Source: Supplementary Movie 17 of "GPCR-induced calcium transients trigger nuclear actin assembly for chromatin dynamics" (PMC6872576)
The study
The authors stimulate living mouse NIH3T3 fibroblasts with receptor ligands or a calcium ionophore, film actin in the nucleus, and test whether the formin INF2 has a role.

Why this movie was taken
It is the re-expression condition of an INF2 knockdown experiment with LPA (20 µM), a ligand of G protein-coupled receptors. Cells stably express nAC-GFP (gray), a nuclear-targeted anti-actin nanobody. They were transfected with AC-mCherry-NES (red), a cytoplasmic actin probe, BFP-INF2-CAAX, and an AlexaFluor 647-labelled siRNA against the 3'-UTR of INF2. The BFP and AlexaFluor signals do not appear in the two panels. Left: gray channel alone; right: gray and red merged. Live confocal imaging; the clock runs from 00:00 to 02:30 (apparently min:s) over 31 frames, so about 5 s apart. LPA is probably added at time zero, as stated for a related movie. The scale bar is probably 20 µm, as in related movies; neither is confirmed for this one.

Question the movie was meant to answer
Does nuclear or cytoplasmic actin change after LPA in cells with INF2 silenced and re-expressed, and if so, when, where and in which cells?

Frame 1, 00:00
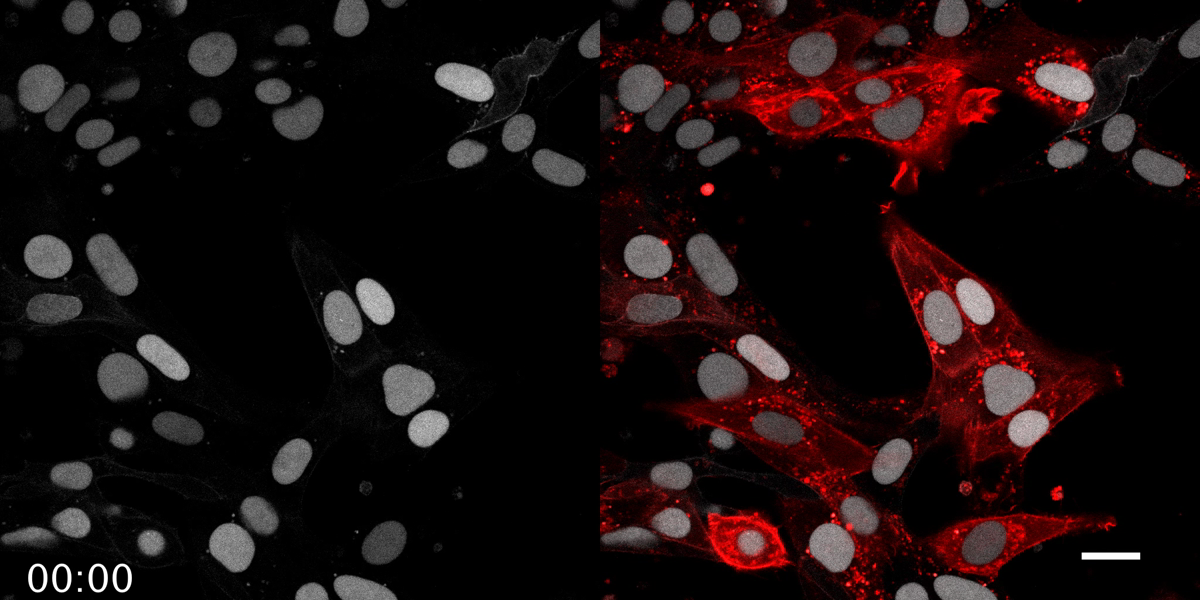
These NIH3T3 fibroblasts keep actin in two pools, a filament-rich cytoplasm and a nucleus where most actin is normally monomeric or in short, sparse filaments. Known from other work: LPA receptors coupled to Gq raise calcium within seconds, and calcium acting through calmodulin can release the formin INF2 from inhibition. INF2-CAAX sits in the ER and is also reported at the inner nuclear membrane [PMC11549082], so it could build actin both around and inside the nucleus. Here the siRNA targets the 3'-UTR of endogenous INF2, which the re-expressed construct presumably lacks, so the test is whether INF2-CAAX restores a response. Neither siRNA nor BFP is displayed, so I cannot tell which cells are silenced or rescued.

The cells look unstimulated. nAC-GFP fills the nuclei almost evenly, with no filament network; one nucleus in the wedge-shaped pair holds a tiny bright speck, possibly a small actin assembly or probe aggregate. AC-mCherry-NES, in only some cells, marks cortical actin, edge fibres and ruffle-like protrusions, but no continuous perinuclear actin ring. In a two-lobed cell near the upper right margin, nAC-GFP has stayed in the cytoplasm and outlines a crisp cortex, so it serves there as a second cytoplasmic actin probe; that cell has almost no AC-mCherry-NES.

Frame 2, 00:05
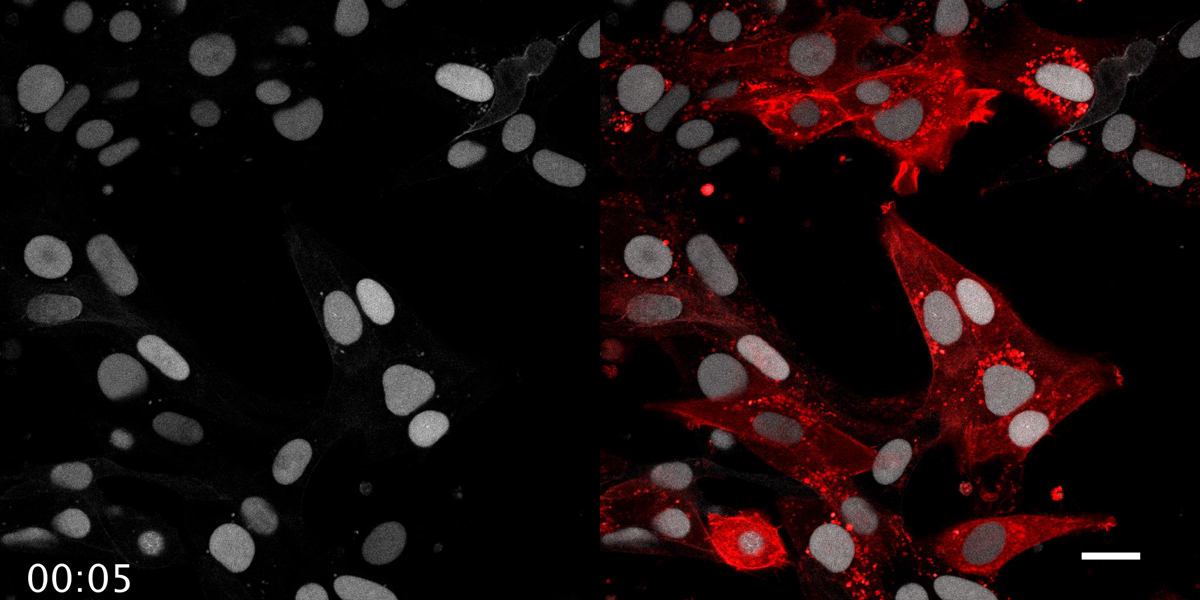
Cytoplasmic actin is already redistributing within the first five seconds. In the small, strongly AC-mCherry-NES-positive cell near the bottom, probe next to the nucleus rises by about 40%, filling the darker zone there. The elongated bottom-right cell brightens around its nucleus while its edge softens, and in the wedge-shaped pair the fibres dim against a stronger cytoplasmic haze. The two-lobed cell near the upper right margin likewise starts to lose contrast between its nAC-GFP-marked cortex and its interior. This is how a calcium-driven actin reset behaves in other cells: INF2 builds filaments along the ER while cortical actin is taken down at the same time [PMC5140269]. Calcium and INF2 are not visible here, so that cause is inferred.

The nuclei lag. nAC-GFP is still diffuse in most of them, although the small bottom cell's nucleus is becoming mottled. The speck in the wedge-shaped pair predates this interval. Nuclear edges soften slightly in several cells, so a small focus shift may add to the change, but it would not by itself move signal from cortex to cell interior. No definite perinuclear ring has formed.

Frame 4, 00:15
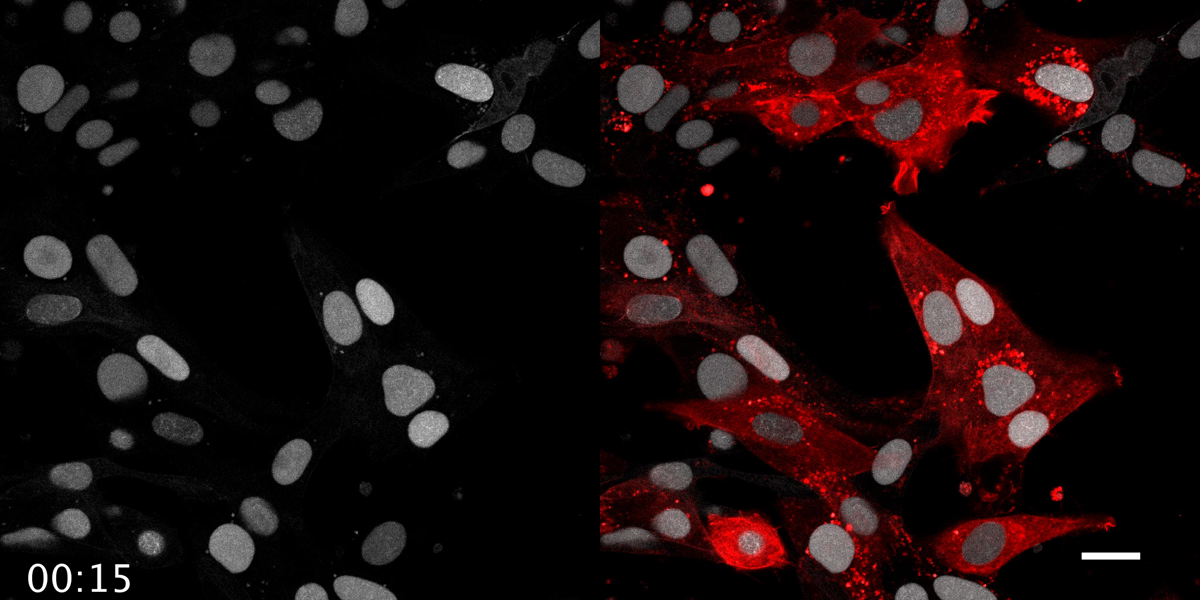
The actin response now spreads through cytoplasm and nucleus together. Nuclear assembly starts at different moments: the spindle-shaped cell's nucleus, below and to the left of the wedge-shaped pair, turns abruptly from smooth to patchy by 00:10, as the small bottom cell's nucleus mottling sharpens, and the bean-shaped nucleus of the upper cells turns grainy between 00:10 and 00:15. The bright nucleus near the upper right margin also gains specks, and the oval nucleus near the left edge briefly shows a thin straight streak at 00:10. nAC-GFP gathering into grains and a streak fits filaments assembling from the monomer pool.

In the cytoplasm, AC-mCherry-NES haze keeps rising in the responding cells and in the wedge-shaped pair, whose fibres dim further although its nuclei stay smooth. The two-lobed cell loses much of its sharp cortical line as nAC-GFP fills its interior, and a thin rim begins to edge a small dark compartment inside it, probably its nucleus cut near one surface. Neighbouring nuclei keep clear edges, so defocus is a weak explanation. This exchange between cortex and interior suits calcium-activated INF2 at the ER, but rescue cannot be assigned to particular cells; the two-lobed cell, with almost no AC-mCherry-NES, may be using its own INF2.

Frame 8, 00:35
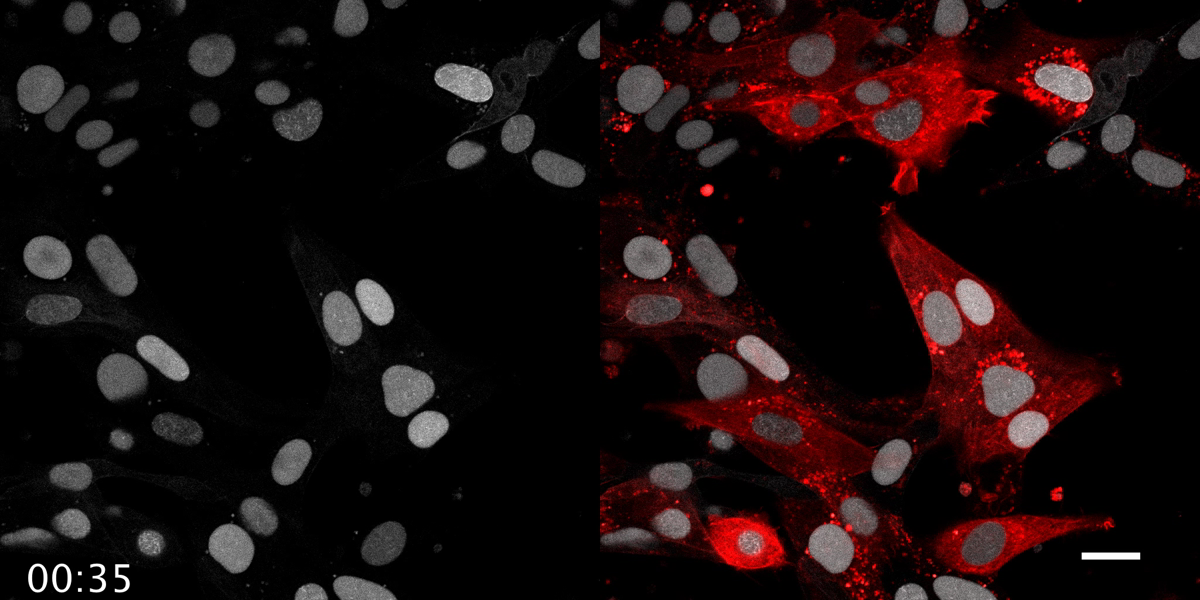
The responding nuclei keep building actin. In the bean-shaped nucleus, nAC-GFP goes from fine grain to bright specks and short clumps separated by darker gaps, and the contrast is still rising at 00:35. In the bright nucleus near the upper right margin, curved filaments now run just beneath the envelope, leaving a smoother centre. That placement fits nucleation from the inner nuclear membrane, where INF2 is reported [PMC11549082], though no formin is visible here. The spindle-shaped cell and the small bottom cell hold an already established patchy or mesh-like pattern. Such persistence makes noise unlikely.

The cytoplasmic reset reaches its full extent. AC-mCherry-NES haze around the nuclei is near its highest, the small bottom cell is almost uniformly filled, and the wedge-shaped pair has its weakest fibres. In the two-lobed cell near the upper right margin, nAC-GFP forms a continuous rim around the small dark compartment, about 30% brighter than the surrounding cytoplasm, while the cortex is at its lowest relative to the interior. The wedge-shaped pair's nuclei stay smooth apart from their persistent specks, so cytoplasmic redistribution alone does not predict nuclear assembly. Differences in INF2 level, silencing or calcium signal could explain this, but none is visible here.

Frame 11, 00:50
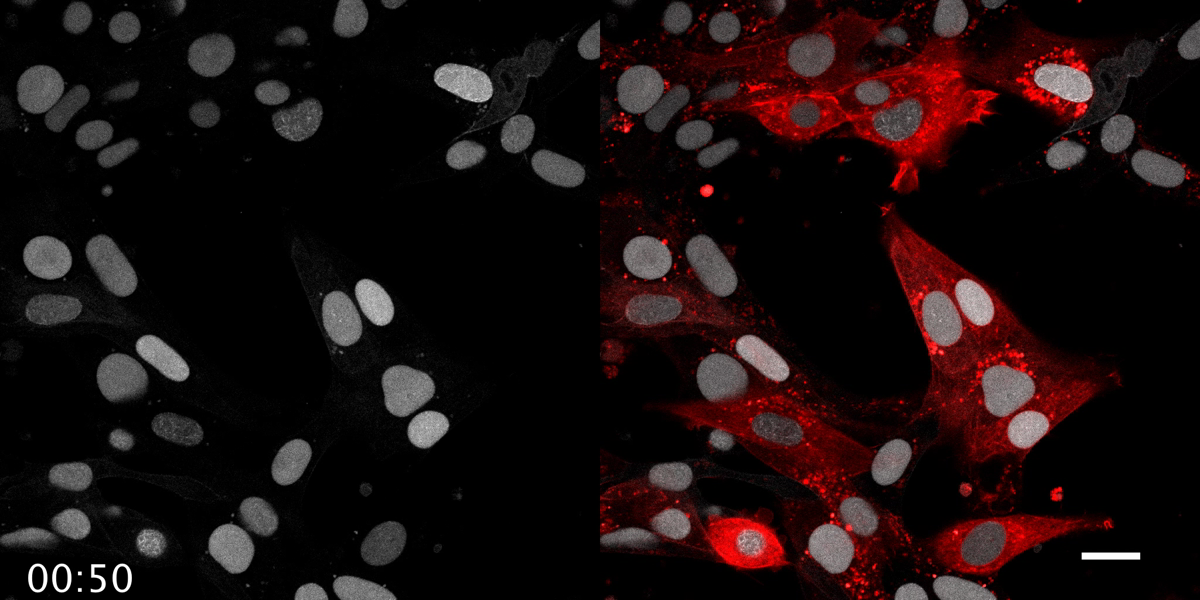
The nuclear response is being held, while the small bottom cell begins to bleb. In the bean-shaped nucleus, nAC-GFP keeps its bright specks and short clumps with little further gain, and the nuclei of the spindle-shaped cell, the small bottom cell and the bright cell near the upper right margin keep their patterns. A steady pattern like this probably means that new filament assembly roughly balances disassembly while the signal lasts. The oval nucleus near the left edge is already becoming more even, so the hold is not universal.

Cytoplasmic actin also stays in its redistributed state: AC-mCherry-NES haze remains high, the wedge-shaped pair's fibres remain faint, and the rim around the two-lobed cell's dark compartment persists. Against this background the small bottom cell pushes out faint rounded bulges, traceable from about 00:40 and clear by 00:50, with little actin along their surface. They look like blebs inflating where the cortex has been weakened or has detached, probably under RhoA-driven contractility, which LPA is known to stimulate. The nuclei of the wedge-shaped pair, the round nucleus beside the bean-shaped one and the elongated bottom-right cell's nucleus stay nearly smooth, although all lie in AC-mCherry-NES-positive cytoplasm.

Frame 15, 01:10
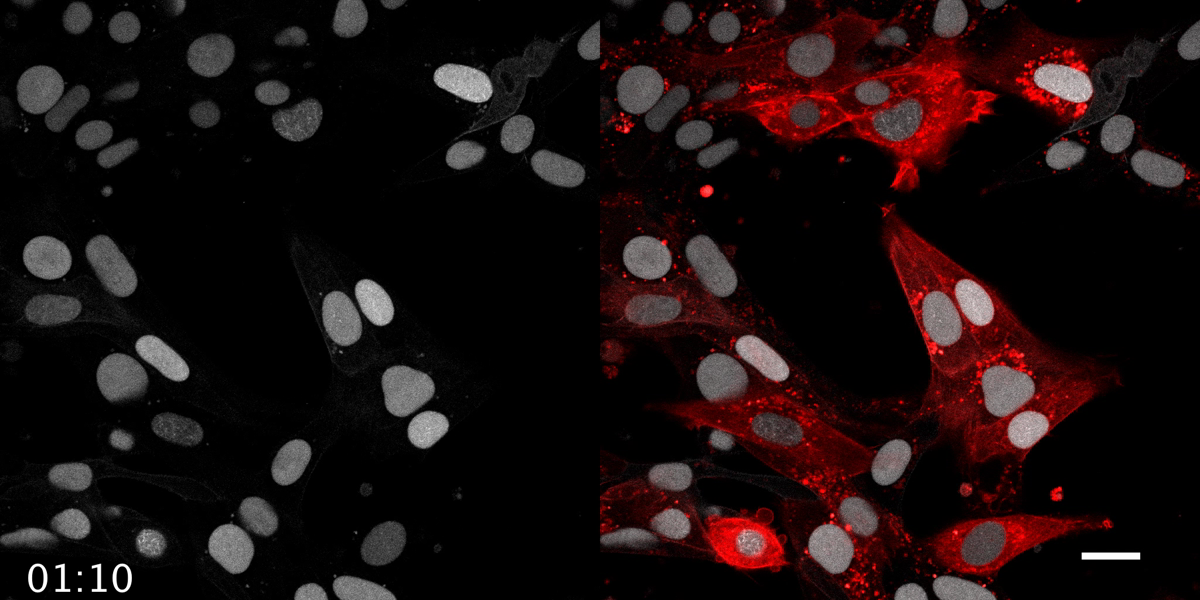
Cytoplasmic actin begins to recover while nuclear actin is mostly still at its plateau. The bean-shaped nucleus is at its most clumped, and the spindle-shaped cell's and small bottom cell's nuclei remain patchy. The bright nucleus near the upper right margin loses some of its filament pattern and the oval nucleus near the left edge keeps smoothing, so disassembly has overtaken assembly only in these. Nuclear filaments therefore do not decline in step across cells, probably because each cell's signal or formin activity lasts a different time.

In the cytoplasm, AC-mCherry-NES haze starts to thin in the small bottom cell, the spindle-shaped cell and the wedge-shaped pair, and fibres in the wedge become somewhat clearer; around the bean-shaped nucleus the haze stays high, although the border of its smaller neighbour sharpens. This fits cortical actin reassembling as a calcium-driven formin burst weakens; LPA can also strengthen fibres through RhoA. The small bottom cell's blebs have grown rounder, and the largest gains a thin actin-positive outline from about 01:00, as expected when a cortex reforms beneath detached membrane. The two-lobed cell keeps its rim around the dark compartment.

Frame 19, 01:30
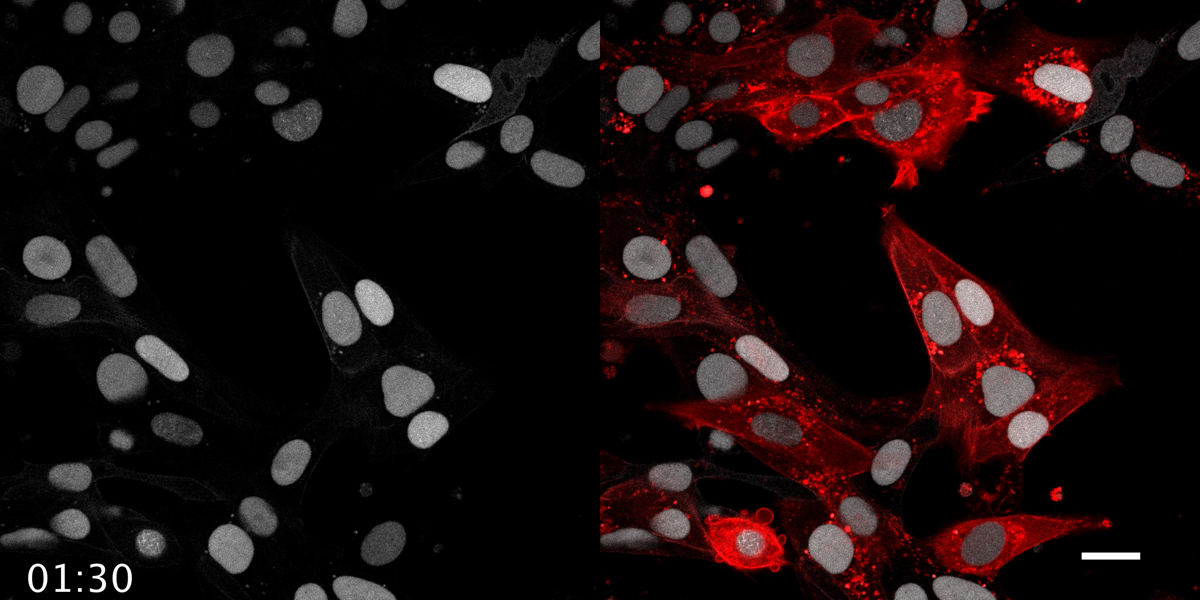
The nuclear actin is slowly disassembling, while the cortex keeps strengthening. In the bean-shaped nucleus, nAC-GFP still marks clumps, but they begin to fade against a more even background over these 20 seconds. The spindle-shaped cell's nucleus becomes a little less patchy, the bright nucleus near the upper right margin is almost smooth again, and the small bottom cell's nucleus keeps its mesh of bright specks, so the decline is gradual and differs between cells. Filaments are probably being severed and depolymerised faster than a waning formin signal replaces them.

In the cytoplasm, AC-mCherry-NES sharpens along the upper cells' borders and along the edge and internal fibres of the wedge-shaped pair, whose nuclei stay smooth. The small bottom cell's rounded bulges now mostly have an actin-positive outline, which strengthens the bleb reading: pressure pushes membrane off the cortex, then actin reassembles beneath it. LPA is known to drive such contractility through RhoA and myosin, so this later phase may not need INF2. The nAC-GFP rim around the two-lobed cell's dark compartment is still distinct, so cytoplasmic recovery also differs between cells.

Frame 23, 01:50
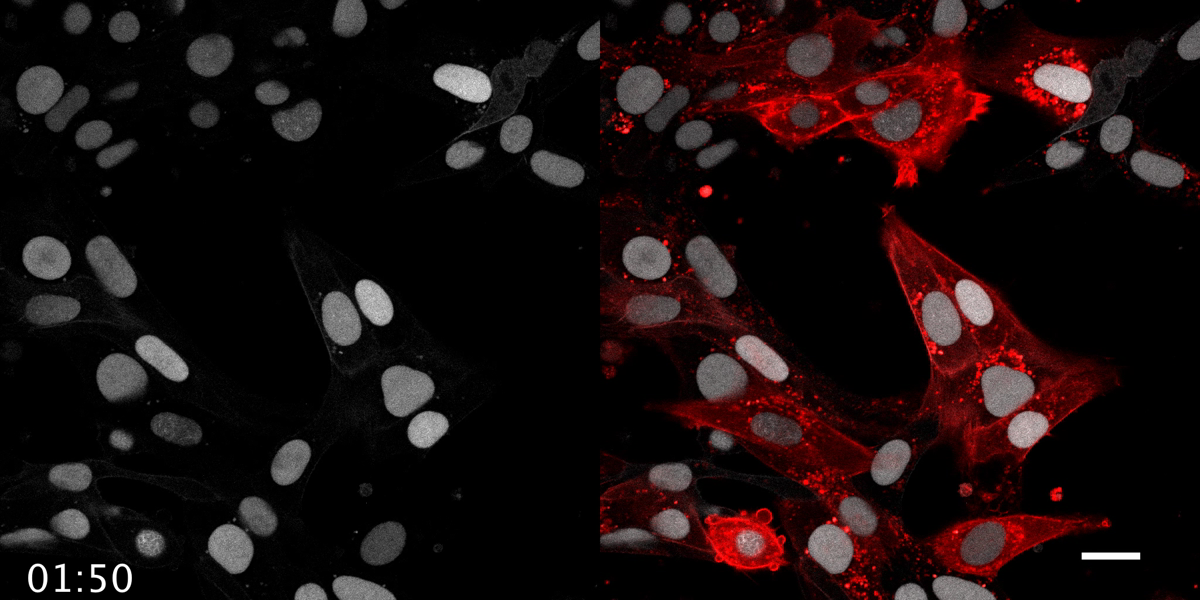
The nuclear actin keeps disassembling slowly, while cytoplasmic actin continues to return to the cortex. In the bean-shaped nucleus, nAC-GFP specks persist but stand out less from an increasingly even background, with no sudden collapse. Its average brightness holds steady meanwhile, so filament turnover after assembly has weakened explains the loss better than bleaching of the probe. The spindle-shaped cell's nucleus remains patchy, and the small bottom cell's nucleus keeps its bright specks.

The small bottom cell's blebs have stopped growing, and their AC-mCherry-NES-positive outlines thicken, as expected when a cortex reforms beneath detached membrane. Its cytoplasm also clears, leaving rounded actin-rich spots inside. Around the bean-shaped nucleus AC-mCherry-NES haze falls back to about its starting level, and the wedge-shaped pair's fibres regain most of their contrast, so cortical recovery is still finishing there. In the two-lobed cell near the upper right margin the rim around the dark compartment weakens, but its interior stays brighter with nAC-GFP than at the start; its two lobes were present from the beginning and are not new blebs.

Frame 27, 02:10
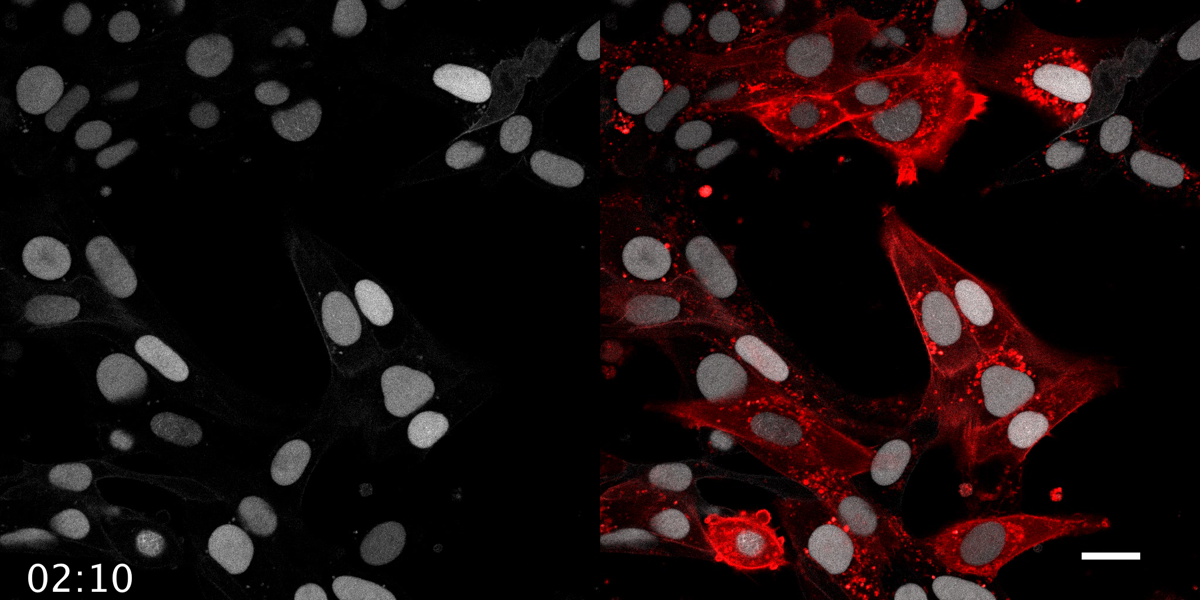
The small bottom cell is now starting to pull its blebs back in, while the remaining nuclear actin continues to disassemble. At 01:50 this cell carried several round bulges with AC-mCherry-NES-positive outlines; by 02:10 the smaller ones have shrunk and thickened into a lumpy, actin-rich margin, whereas the largest, on its upper side, is only slightly smaller and still hollow with a bright outline. In other blebbing cells, a cortex reforms inside the bleb and is drawn back into the cell with its membrane [PMC4632591], which probably explains the retraction here, although myosin is not labelled.

In the bean-shaped nucleus, nAC-GFP keeps some specks and short rods on a smoother background. The spindle-shaped cell's nucleus also evens out, leaving a thin straight rod near one end, which makes filaments or bundles more likely than probe clumps. The small bottom cell's nucleus still has a mesh of bright specks, so it is the slowest to recover, perhaps because its signalling or contractility lasts longer. The rim around the two-lobed cell's dark compartment fades further. The wedge-shaped pair's nuclei and fibres and the upper cells' ruffles change little, which suggests a cortical plateau outside the blebbing cell.

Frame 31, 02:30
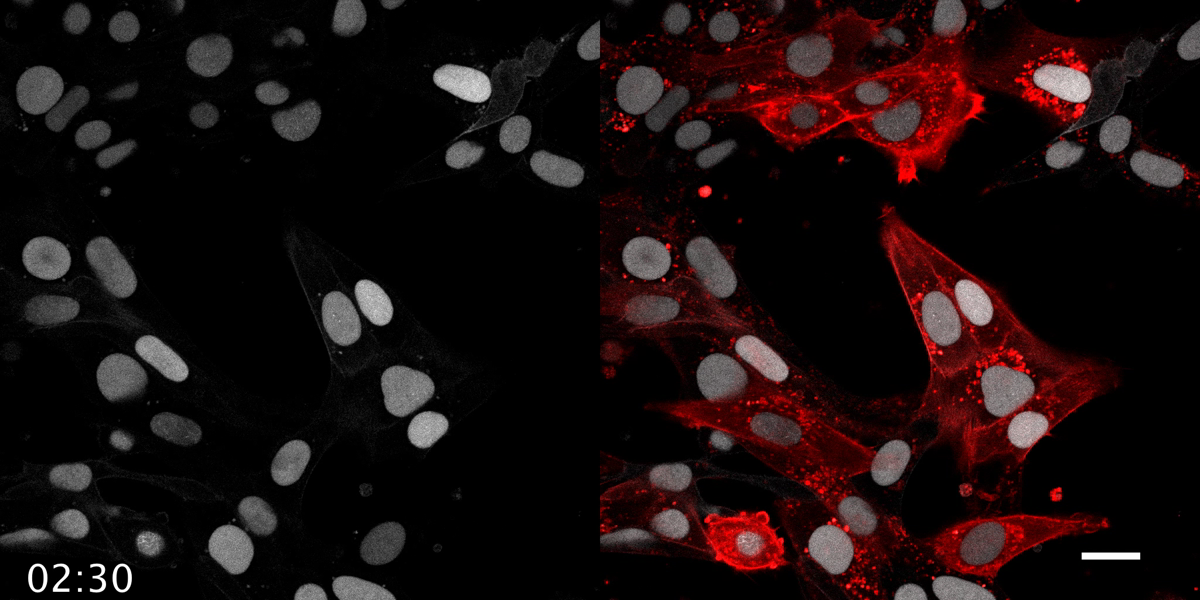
The bean-shaped nucleus has now taken apart most of its stimulated actin. nAC-GFP still marked a few specks and short rods there at 02:10; these thin out through 02:20, and by 02:30 roughly two-thirds of the gain in texture is gone, leaving faint grain. The spindle-shaped cell's nucleus has lost only about half and keeps a short bright segment. Assembly within seconds and loss over more than a minute suggests a brief formin burst followed by slower disassembly; the nuclei hold their average brightness, so bleaching is not the explanation. The rim around the two-lobed cell's dark compartment has almost gone.

The specks in the wedge-shaped pair were there at the start, so they are probably stable aggregates unrelated to LPA. The small bottom cell keeps its speckled nucleus, a lumpy, actin-rich margin and one rounded bleb, while the upper cell's side ruffle becomes more compact and bright. A reversible response fits INF2 rescue: in the paper's companion movie of silenced cells given BFP without INF2, LPA produces no comparable nuclear network. But some cells without evident AC-mCherry-NES redistribute actin here too, perhaps with their own INF2, and without the BFP and siRNA signals I cannot match response to rescue cell by cell.

